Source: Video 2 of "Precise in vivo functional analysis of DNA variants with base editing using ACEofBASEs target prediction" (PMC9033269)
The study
The authors inject base editor mRNA and guide RNAs into one-cell medaka (Oryzias latipes) embryos to change single DNA bases, then examine the injected (F0) embryos for eye, heart and other phenotypes.

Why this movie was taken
It belongs to the experiments on kcnh6a, which encodes the potassium channel ERG, needed for cardiac repolarization. The cytosine base editor evoBE4max was used to introduce a premature stop codon in this gene. Two whole embryos are shown side by side, labelled "normal" (left) and "cardiac" (right); these are the authors' labels, and "cardiac" is one of their phenotype groups. Whether the left embryo is a control injection (guide RNA only) is not stated, nor is the exact age (other heart scoring in the paper was at 4 days post fertilization). Stereomicroscope view with no fluorescent marker; colours are natural. The printed clock runs from 00:00 to 09:55 seconds (about 10 s). Scale bar 400 µm.

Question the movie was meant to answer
How do the beating and shape of the heart compare between the two embryos?

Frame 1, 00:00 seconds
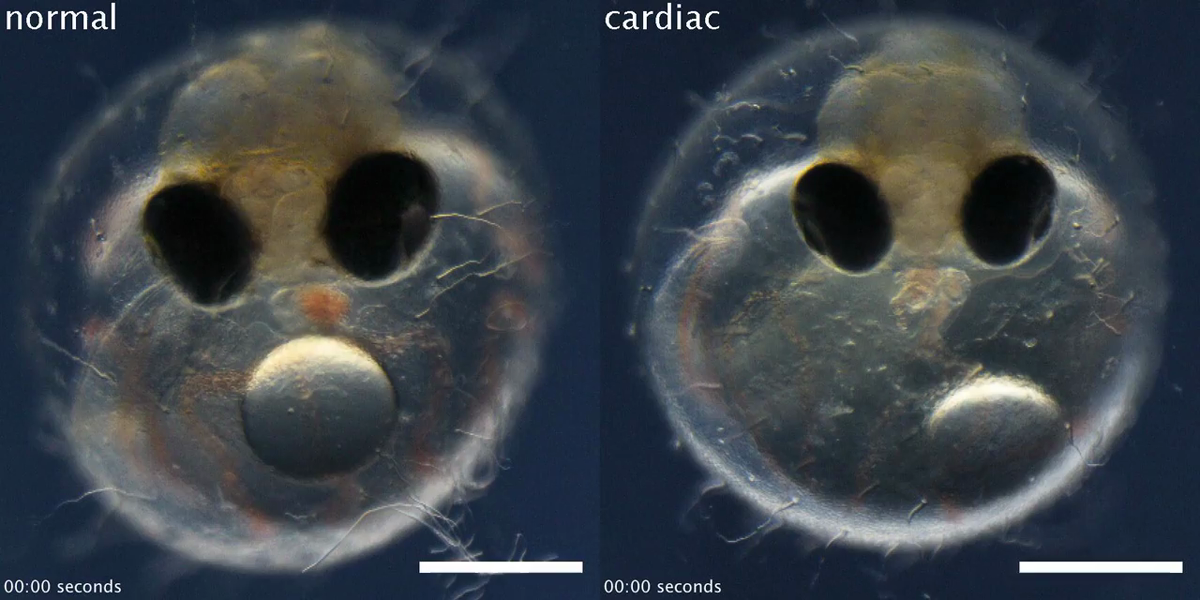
Two medaka embryos lie in their chorions, head over the yolk, with the heart just below and between the pigmented eyes. Blood normally drains across the yolk in large veins, enters the atrium, passes to the ventricle and leaves for the head and body. Each beat starts with pacemaker cells at the inflow end, and the action potential spreads from one cardiomyocyte to the next. The ERG channel encoded by kcnh6a carries potassium out of these cells, ending each action potential so that they can relax and fire again. In zebrafish, losing this channel prolongs the ventricular action potential, so the ventricle follows only every other atrial beat or falls silent [PMC7844309]. The premature stop codon tests whether medaka needs it too, though F0 embryos are often mosaic for the edit.

In the normal embryo, the heart region holds a compact, deep red pool of blood. In the cardiac embryo, the heart is pale and irregular, with a small blood-tinged patch and a faint reddish strand leading onto the yolk, probably the inflow tract. Red cells also lie along a band that curls round the yolk edge and ends in a rounded tip near one eye, probably the tail, so blood has formed; the pale heart suggests poor filling, or simply a different phase of the beat. Both heads and eyes look well formed, arguing against general developmental failure. Rhythm cannot be judged yet.

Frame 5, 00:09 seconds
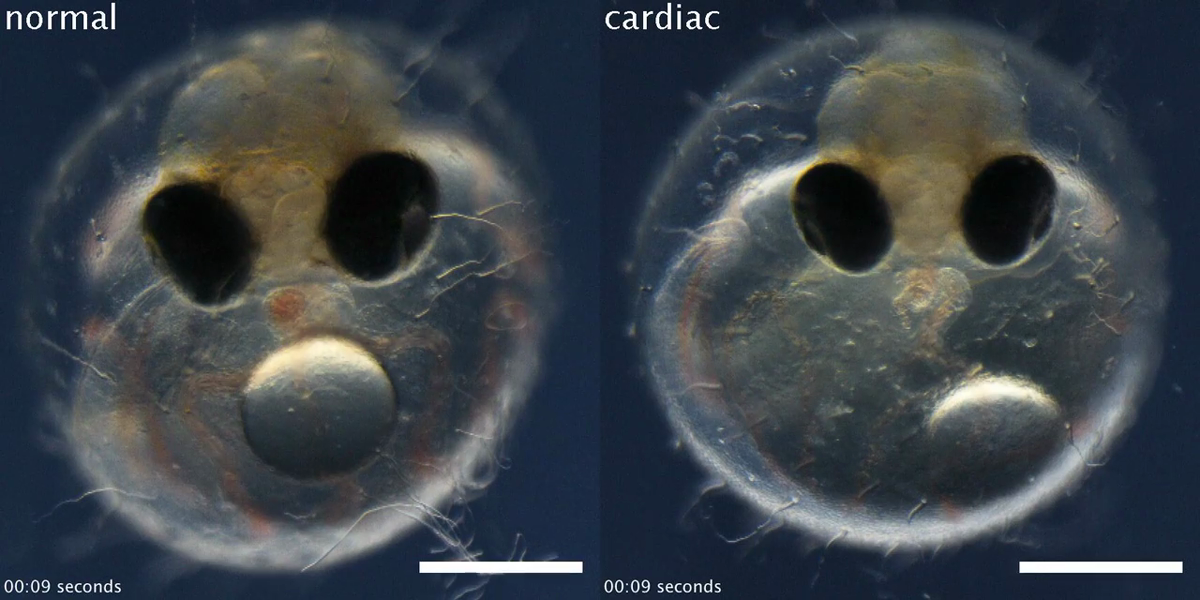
The normal atrium contracts and hands its blood to the ventricle. Red cells fill the chamber on the embryo's left at first, stretch across both at 0:04, and by 0:09 are packed into the chamber on its right while the first is pale and drained. In fish embryos at this stage the atrium usually lies left and the ventricle right, so these are probably one atrial contraction and the filling of a relaxed ventricle. The clock's last two digits count sixtieths of a second, so the whole transfer takes about 0.15 s.

The cardiac heart lengthens a little over the same moments. The pale ring on the embryo's left opens toward the yolk, and speckled red cells line the strand below it, which fits an atrium relaxing and taking in venous blood. The knot of tissue beside it, on the embryo's right, changes little. So short a stretch covers only part of a beat and cannot establish arrest or poor filling, but the heart's irregular, funnel-like shape already differs from the two rounded chambers of the normal embryo, and that shape could itself impede filling.

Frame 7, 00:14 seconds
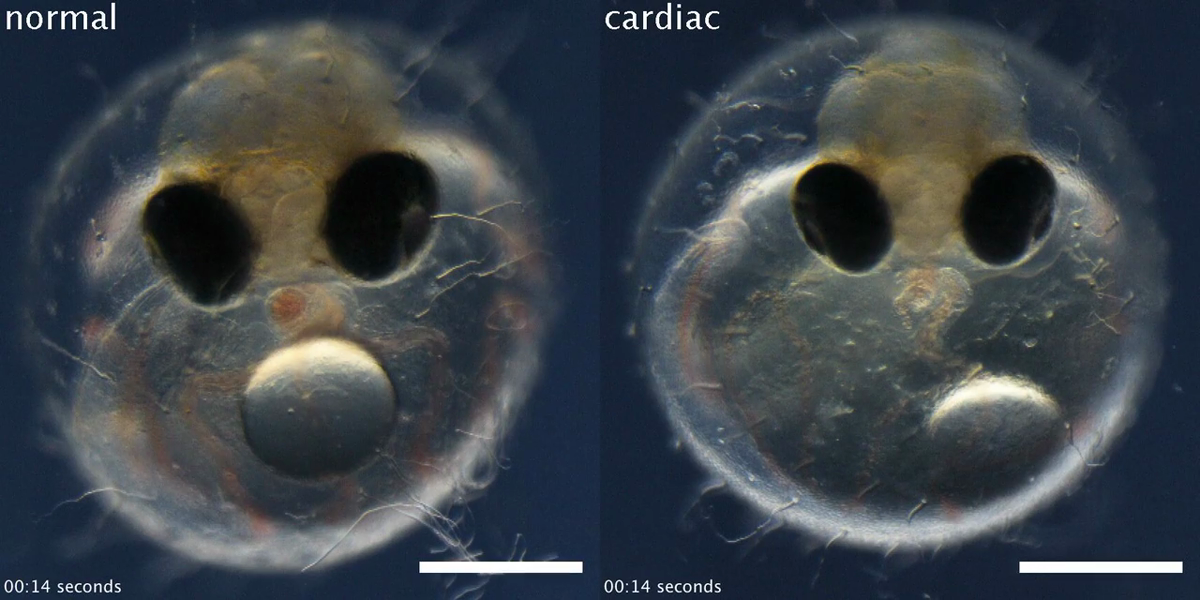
The normal heart has begun refilling its atrium while the ventricle still holds its load. The chamber on the embryo's right stays packed with red cells, and a paler blood tint returns to the previously drained chamber on its left, strongest along the lower side facing the yolk veins. This fits atrial relaxation and venous return while the ventricle is activated after the usual atrioventricular delay, though ventricular ejection is not yet visible.

The cardiac heart keeps its lengthened form, with red cells speckling the strand that joins the lobe to the yolk and a small blood-tinged centre in the neighbouring knot. Less than a quarter of a second has passed since the start, so this stillness could be the ordinary pause between contractions. Its abnormal shape stands; poor filling or a silent ventricle from lost ERG current needs a longer stretch to test.

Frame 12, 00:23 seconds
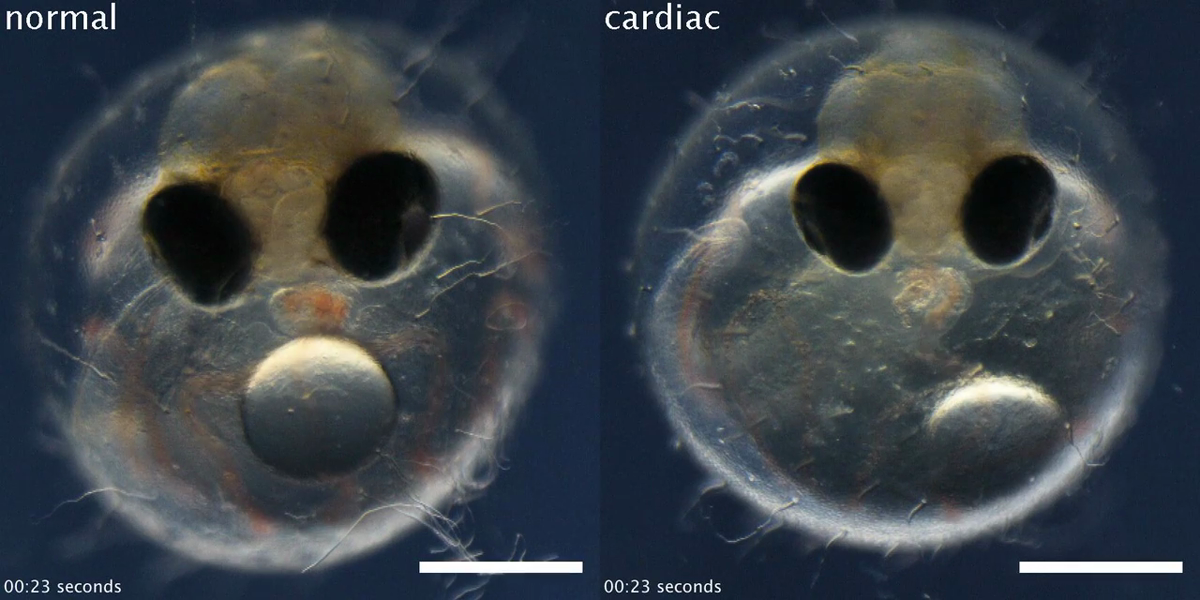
The normal ventricle now ejects while its atrium fills. Red cells packed in the chamber on the embryo's right at 0:14 thin out by 0:18 and leave only a faint residue at 0:23, while the left chamber deepens to red. The left chamber began tinting on its yolk side while the ventricle was still full, so this is probably venous return rather than backflow through the valve. The atrium is loaded again about 0.4 s after the start but has not yet contracted a second time, so a beat lasts longer than that.

The cardiac heart is not motionless. Its lower strand toward the yolk fades, and the red cells that lined it now form a smooth crescent running up into the lobe on the embryo's left. The inflow end, perhaps the sinus venosus or lower atrium, is therefore contracting first and pushing blood headward, the direction expected if the pacemaker sits at the inflow. The central pale knot changes little and never fills deeply, which could reflect a silent ventricle, but its identity remains uncertain.

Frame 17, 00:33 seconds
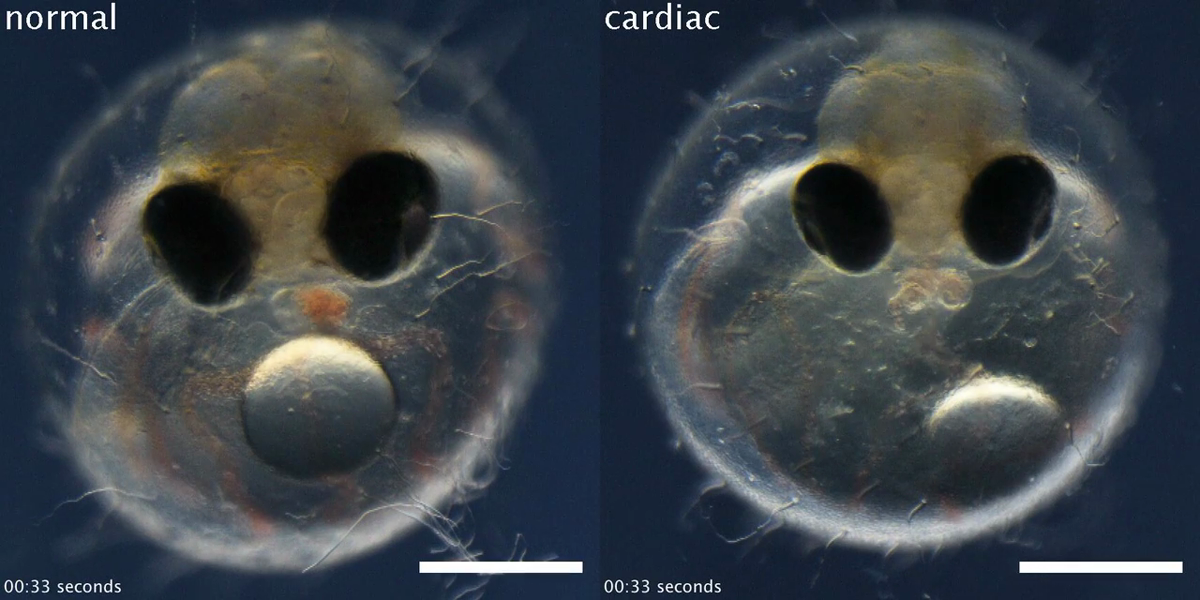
The cardiac embryo's heart shows a clear contraction in the chamber on its left, probably the atrium. At 0:23 a crescent of red cells curves through it from the yolk; by 0:28 the lower end has emptied and drawn up and the blood fills a rounded lobe. By 0:33 this lobe is a smaller, paler ring, with the remaining tint beside the central knot. The squeeze thus runs from the inflow end to the lobe within about 0.15 s, so pacemaking and conduction still work in at least this chamber. Red cells fade from the yolk-side inflow and reappear there as the lobe shrinks, which could be fresh venous return or leakage backward. The knot shifts slightly but never fills or squeezes strongly, as expected if lost ERG current leaves the ventricle unable to repolarize and fire again.

The normal ventricle has emptied to a pale chamber, while the atrium holds a compact, deep red load that is still there at 0:33. With the previous contraction beginning just after 0:00, a beat lasts at least half a second.

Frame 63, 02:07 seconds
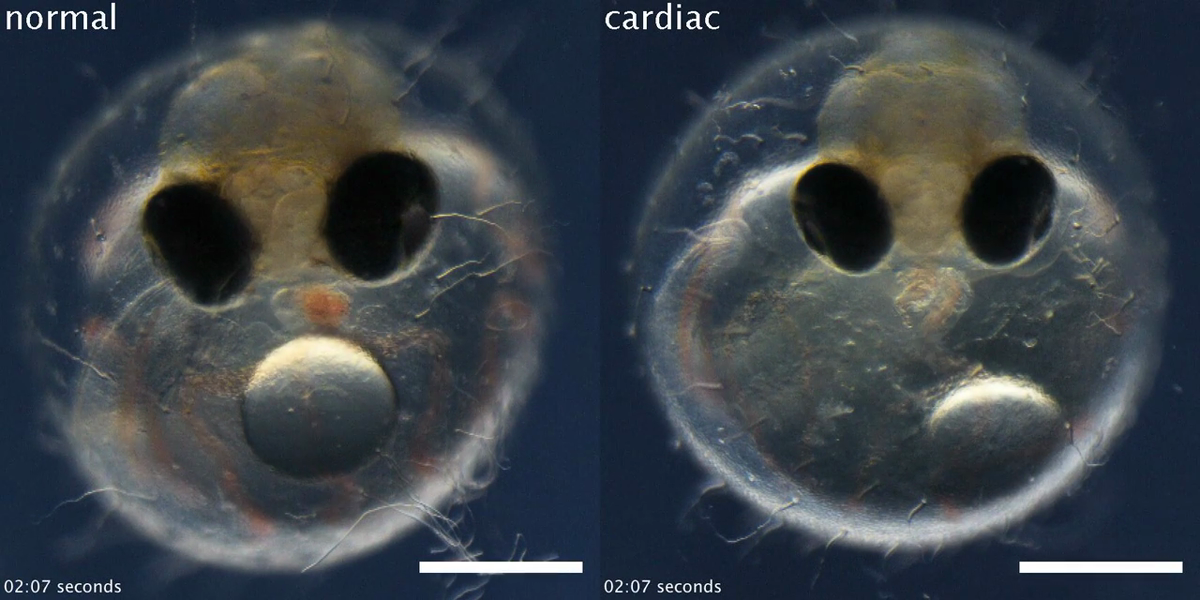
The normal heart repeats the same atrium-to-ventricle sequence beat after beat. Red cells pack the atrium at 1:34, move into the ventricle by 1:43 and stay there at 1:48; the atrium then refills as the ventricle empties, and is fully loaded again by 2:02–2:07. A beat lasts about 0.52 s, roughly 115 per minute.

The cardiac heart also repeats its motion. Its probable atrium holds a crescent of blood at 1:34, gathers it into a rounded lobe at 1:39–1:43, shrinks to a pale ring at 1:48 and lengthens again toward the yolk by 1:53. Successive lobes are about 0.6 s apart, so pacemaking seems largely preserved. The knot still never takes a dense load of blood, which supports a silent ventricle, as expected from lost ERG repolarizing current, though malformation or a narrowed atrioventricular passage could also limit filling.

Yet blood is still circulating in this embryo. Red cells file forward through its yolk veins toward the heart at about 80 µm/s. A steady return means that some blood must be leaving the heart, so its passage is unlikely to be completely blocked.

The tip of its tail also flicks slightly at about 1:27, so its trunk or tail muscle can contract.

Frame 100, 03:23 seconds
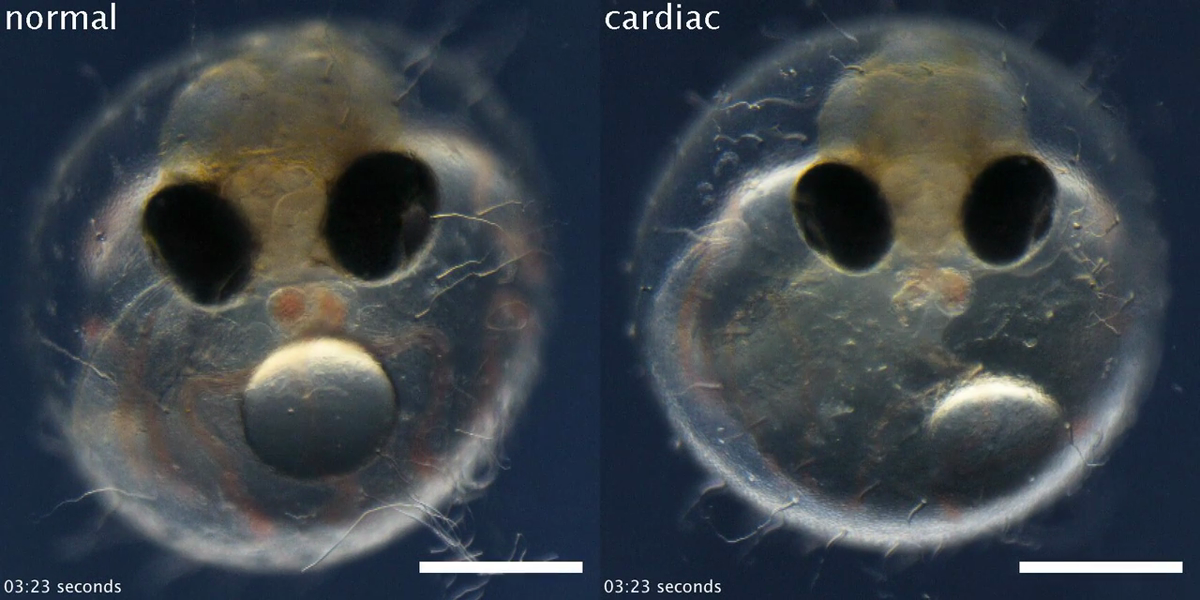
The normal heart completes another one-to-one atrioventricular cycle. The packed ventricle empties between 2:50 and 2:54 as red cells fill the atrium, which stays loaded until 3:08. Atrial contraction then moves that load across within about 0.1–0.2 s; the ventricle is packed by 3:18, and by 3:23 the atrium is already refilling. This beat lasts about 0.5 s, so each ventricle repolarizes in time for the next, as ERG current should allow.

The cardiac heart's probable atrium also completes a beat. Its blood-filled lobe is rounded at 2:50–2:54, a reddish inflow strand extends toward the yolk at 2:59–3:04, and the lobe is full again at 3:23. Successive full lobes are about 0.6 s apart, so its rate is a little slower than the normal heart's. The central knot gains at most a faint tint and shows no strong fill-and-empty cycle. The defect therefore lies probably downstream of the pacemaker, in ventricular excitation or filling, but the movement cannot separate lost ERG current from a structural narrowing.

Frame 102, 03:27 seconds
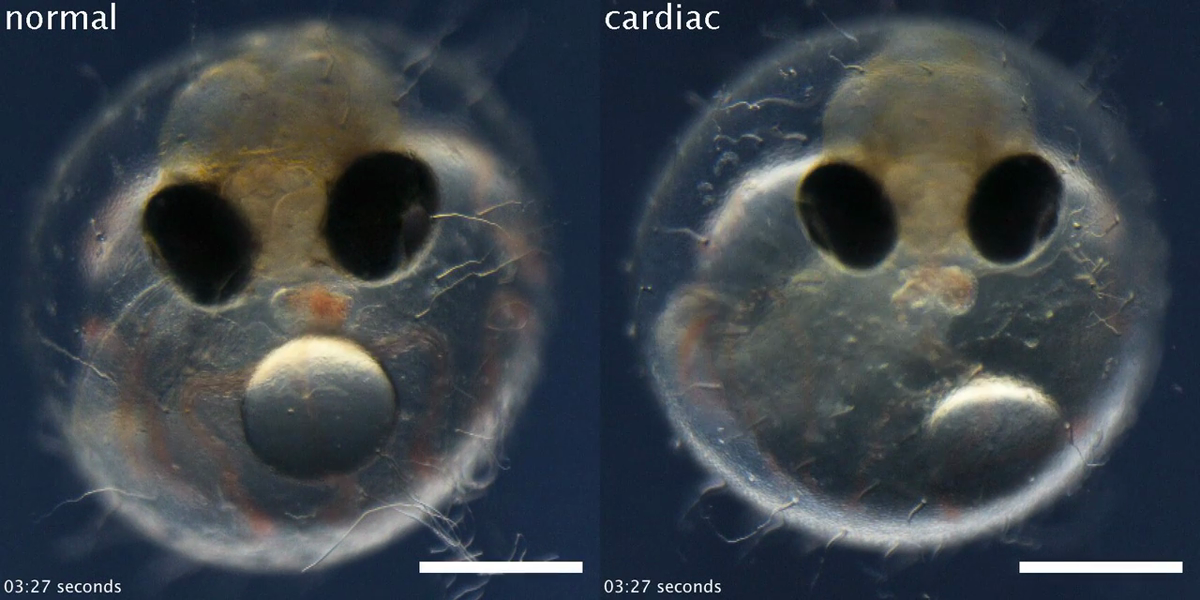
The normal ventricle finishes ejecting within about 0.07 s: at 3:23 red cells were still shared between both chambers, but by 3:27 the chamber on the embryo's right is pale and the blood lies in the refilled atrium. This repeats the one-to-one sequence already seen, with the ventricle clearing quickly.

The cardiac embryo moves abruptly inside its chorion. Its head and eyes shift about 12 µm toward the embryo's left, while the blood-bearing band on the opposite yolk margin pulls its rounded tip back along the yolk, away from the eye, by more than 100 µm; the chorion stays in place. A jump this fast is probably a trunk or tail muscle twitch rather than the slow contraction wave known in medaka yolk coverings, and the rounded, retracting tip identifies the band as the tail. Neuromuscular activity therefore persists despite the heart defect. The probable atrium is at its filled stage and keeps its red load through the jump, with a faint tint already returning to the inflow below it; the knot still does not fill deeply.

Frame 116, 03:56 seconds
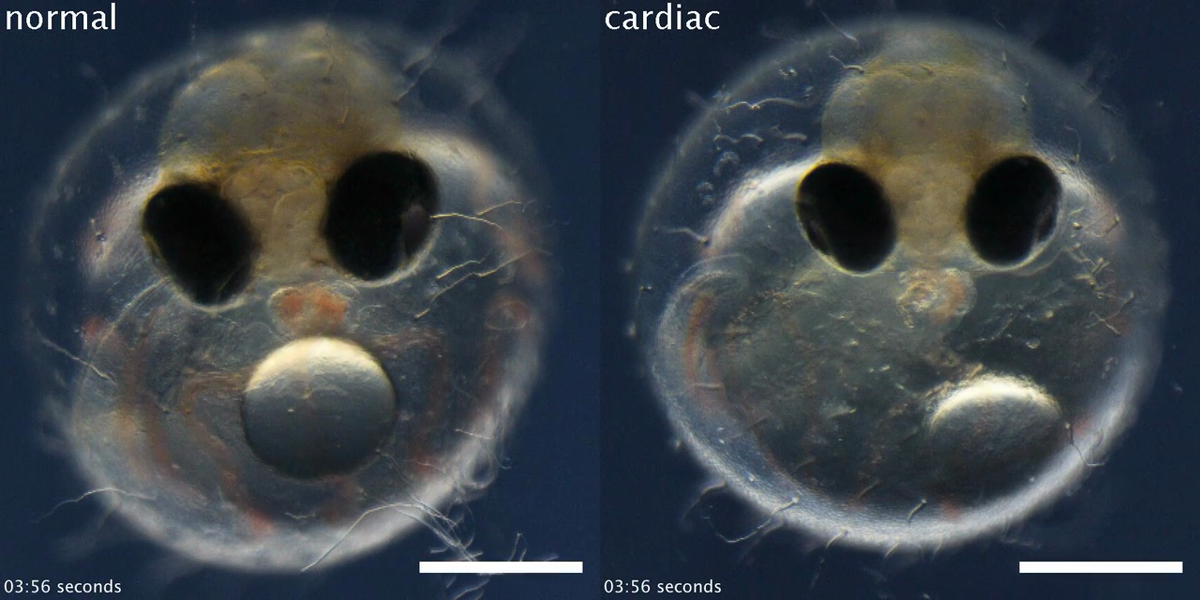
The normal heart completes another full handover, on schedule. Its atrium holds the red-cell load until 3:42 and has pushed it into the ventricle by 3:46. By 3:56 red cells lie in both chambers as the atrium refills, before ejection is complete. The long hold and quick transfer match earlier beats of about 0.5 s.

The cardiac heart keeps its own pace, so the twitch did not disrupt its rhythm. Its probable atrium goes from a red, filled lobe at 3:27 to a smaller ring at 3:32, then an elongated funnel with blood reaching toward the yolk at 3:37–3:42. It gathers the blood into a crescent by 3:51 and begins to shorten at 3:56. The neighbouring knot takes on a weak blood tint as the lobe shrinks, then pales without a strong squeeze. A little blood therefore probably enters it with each atrial contraction, as expected beside a silent ventricle, though a narrow passage could do the same.

The tail slides partway back toward the eye over about half a second while the head drifts back more slowly, as expected when a muscle twitch relaxes.

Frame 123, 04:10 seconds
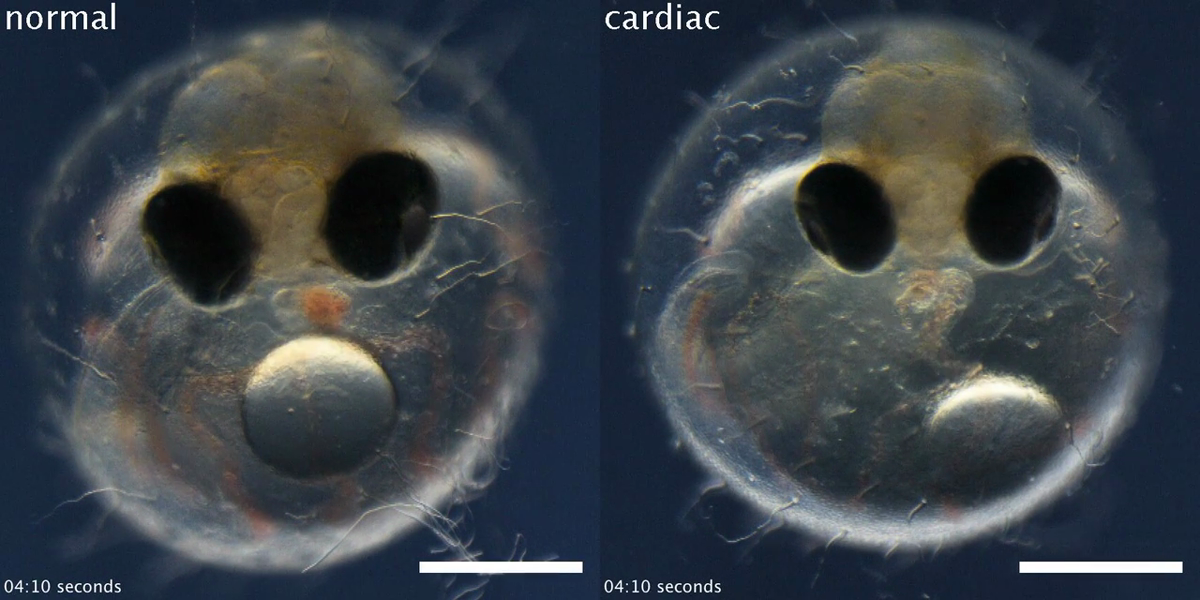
The cardiac heart's probable atrium completes a contraction and relaxes, while the knot beside it, probably the ventricle, shows no matching squeeze. The crescent of blood gathers into a short, red lobe at 4:00. By 4:05 that lobe is a paler ring, and a blood tint spans its upper side toward the knot. By 4:10 the chamber has lengthened again, with a speckled reddish strand reaching the yolk. That strand could be venous return, leakage backward from the contraction, or both. A little blood probably reaches the knot, but no dense pool forms, so lost ERG current silencing the ventricle and a narrow passage both remain possible.

The normal ventricle clears between 3:56 and 4:05, and the atrium holds a compact red load through 4:10. Its beats still recur about every 0.52 s, against about 0.6 s in the cardiac heart. With only this modest difference in pace, the main cardiac defect again lies downstream of the pacemaker.

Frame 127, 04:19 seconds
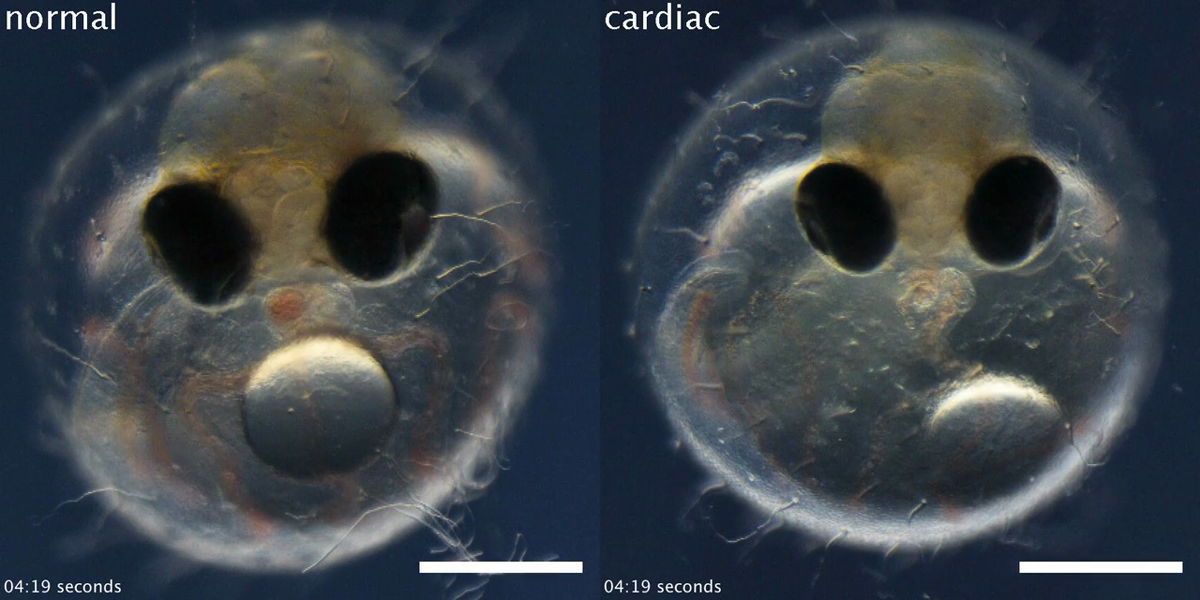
The normal atrium contracts and loads the ventricle. Red cells packed in the atrium at 4:10 span both chambers at 4:15, and by 4:19 they form a compact pool in the ventricle while the atrium is a pale, nearly drained sac. This takes about 0.15 s. The ventricle was last packed at 3:46, so the beat again lasts just over half a second. To accept each load, the ventricle must have relaxed since the previous beat, which normally follows the repolarization that ERG current supports.

The cardiac embryo's probable atrium is between contractions. Its speckled reddish strand becomes a smoother crescent curving toward the yolk by 4:15–4:19, like the shape before earlier contractions, so it is probably gathering venous blood. The knot beside it keeps a small reddish centre but neither swells into a dense pool nor visibly squeezes. Atrial pacing thus persists without effective ventricular filling, though a silent ventricle and a narrowed passage remain indistinguishable.

